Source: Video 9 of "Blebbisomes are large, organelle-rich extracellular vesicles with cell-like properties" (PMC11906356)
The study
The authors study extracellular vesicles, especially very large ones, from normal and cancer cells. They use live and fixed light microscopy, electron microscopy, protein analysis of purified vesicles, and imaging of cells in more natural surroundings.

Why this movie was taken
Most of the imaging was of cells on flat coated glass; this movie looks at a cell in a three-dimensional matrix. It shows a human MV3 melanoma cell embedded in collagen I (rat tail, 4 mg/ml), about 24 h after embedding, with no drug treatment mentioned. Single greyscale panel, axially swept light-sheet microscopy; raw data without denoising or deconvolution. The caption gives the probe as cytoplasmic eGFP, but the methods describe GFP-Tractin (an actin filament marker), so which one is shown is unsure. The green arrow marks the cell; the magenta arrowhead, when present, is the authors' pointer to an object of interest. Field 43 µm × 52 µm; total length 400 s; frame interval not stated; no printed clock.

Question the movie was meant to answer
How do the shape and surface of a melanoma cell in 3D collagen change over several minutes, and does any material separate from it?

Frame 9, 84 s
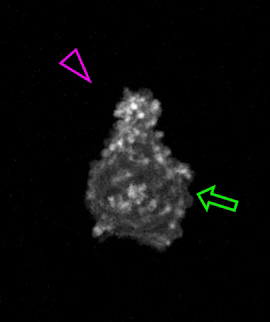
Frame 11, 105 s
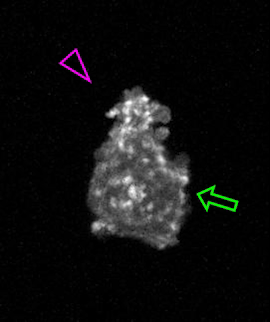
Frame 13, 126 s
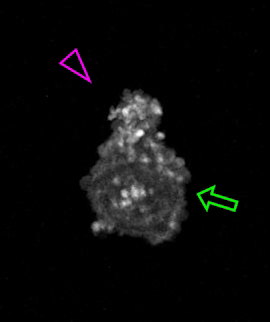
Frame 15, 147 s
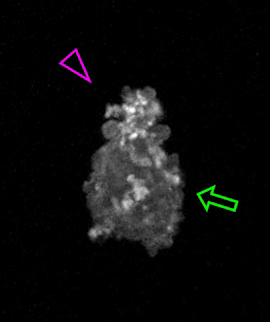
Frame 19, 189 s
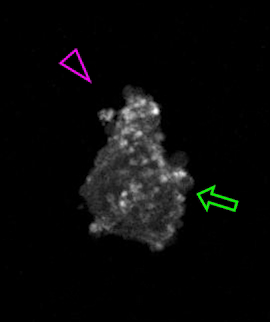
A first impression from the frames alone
A large piece leaves from a persistent actin-rich lumpy projection, not from an inflated bleb. Seen: a bright patch on the knob flank at 63 s becomes a blunt projection at 105 s and a lumpy arm at 147-168 s. It keeps at most a dim narrow contact at 189 s and shows a clear gap by 316 s. It stays bright and lumpy throughout, whereas the smooth dim blebs that could be followed at nearby sites were pulled back within about 20-40 s. Established: a bleb starts as membrane with little cortex. Inference: release here may need a cortex-filled, non-draining protrusion that lost its fluid link to the cell before severing, which differs from simple pinching of an expanding bleb.

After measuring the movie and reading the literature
Detached piece was bright and lumpy before separating
In one release event, the small piece that leaves this melanoma cell looked bright and lumpy for about a minute before it parted, but its spot carried a dim bleb earlier and the images are too far apart to say how it formed or whether its contents were cut off first.

This is one release event in one cell. No other available movie can repeat it, and the tests that would decide the mechanism (a traced precursor, depth information, bleaching of the arm, separate actin and membrane labels) either failed or cannot be run here.

The cell bears a knob covered in small blebs, and during 400 s a piece about 3-4 um long leaves its left flank. The file holds only 20 distinct images, one per about 21 s.

The descriptive core holds. In 4 of 4 images from 105 to 168 s a bright, lumpy arm stands out from the flank, its tip 1.5-2.0 times the cell-body level, while 8 of 9 hand-picked smooth blebs lie below 1.0 and one is at 1.3. The bridge to the knob is 1.36-2.19 until 168 s and 0.86 at 189 s; it fluctuates as dim blebs touch the piece, and the gap is complete at 316 s. The piece has turned by 232 s, so it was probably loose or hinged well before the clear gap. It stays lumpy but dims to the knob's mean level by 400 s.

The contrast with blebs does not hold as written. At 21 and 42 s the same flank carries a smooth dim bleb, and at 63 s the flank is bright with its edge unmoved. That is what a bleb refilling with cortex could look like (general mechanism). I cannot prove the sites are the same, but nor can the first reader link the 63 s patch to the 105 s arm: rim brightness has no image-to-image memory on this knob. '20-40 s' is one or two samples. Brightness may be a phase and not a separate class of protrusion (inference).

A piece already free could also have slid out from behind the knob. The view is probably a projection (inference), and the piece's projected area later more than doubles in 42 s. Whether the signal is actin is uncertain, since caption and Methods disagree. Loss of the fluid link before severing has no measurement behind it.

Fig. 7a shows this event and the text calls the product blebbisome-like. For flat cultures the paper already states that blebbisomes come from a retraction, not a bleb, as sampled DIC frames illustrate; no tail is seen here. The nearest other paper opened follows a bleb released as a large oncosome in DU145 cells. What is left as new is a minute of bright, lumpy appearance before one 3D release. It does not establish a third route. Fast volumes with a membrane label, and bleaching of the arm, would settle it.

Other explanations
(1) A bleb that re-formed its cortex, failed to retract and was shed: about 20%. For: dim bleb on the same flank at 21-42 s, bright at 63 s with the edge unmoved; cortex re-forms at the end of bleb growth and drives retraction. Against: site identity cannot be carried across 21 s; blebs are common all over the knob.
(2) A piece already separate, over or behind the knob, that slid out in the view: about 20%. For: progressive emergence; turning by 232 s; travel of about 4.3, 3.0 and 2.8 um per image at 337-400 s; projected area more than doubling in 42 s. The view is probably a maximum projection (inference), where contact is weak proof. Against: a bridge of 1.36-2.19 x at 105-168 s, around the knob mean, and no free object earlier; both are expected if it was hidden.
(3) Retraction-tail release, as the paper describes in 2D: about 3%. Against: no tail, nanotube or cell retreat seen.
(4) Display or noise artefact: about 2%. Repeated frames and unequal scaling exist, but do not make the arm or the gap.

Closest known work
Nearest besides the source: PMC4484459 (opened in passages): DU145 cells release 1-10 um large oncosomes (modal 2-3 um), one bleb followed live at 30-60 min intervals. Same: size class, cancer cell, live release. Differs: 2D, named bleb precursor, coarser time.
PMC11906356 (source, opened): same event; non-bleb origin stated for 2D; differs by tail and nanotube, not seen here. 
PMC8448080 (opened): review of EV shedding from actin-supported protrusions; same general idea, no lumpy arm. 
PMC9337749 (opened): cortex re-forms at the end of bleb expansion and drives retraction. 
PMC10753850 (opened): blebs as EV precursors in cancer. 
PMC7817837 (abstract only): cytoplasm of expanding blebs is more fluid than that of retracting blebs; not about release.
Left as new: only that in one 3D event, at 21 s sampling, the projection was bright and lumpy for about 60 s before it parted, with no tail seen.

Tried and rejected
Rim correlation to trace the 63 s patch: no persistence (r = -0.07); the extent correlation was only 0.15, so the method cannot track visible blebs either, and the negative means under-sampling rather than absence. Template matching: favoured continuity but edge-dominated, not used. Peak density as a sign of distinct texture: piece 0.22-0.96, knob 0.38-0.54 per um2, overlapping, no claim. Fixed-threshold separation before 274 s failed because dim blebs touch the piece; replaced by the bridge measure. Right flank site: rim brightness 1.76, 1.31, 1.18, 1.76, 1.02, 2.13, 1.30 at 63-189 s suggests bright and dim are phases at one place, or aliasing. Across the knob, larger extent goes with dimmer rim (Spearman -0.38; sectors are not independent), which fits dim inflated and bright contracted phases.

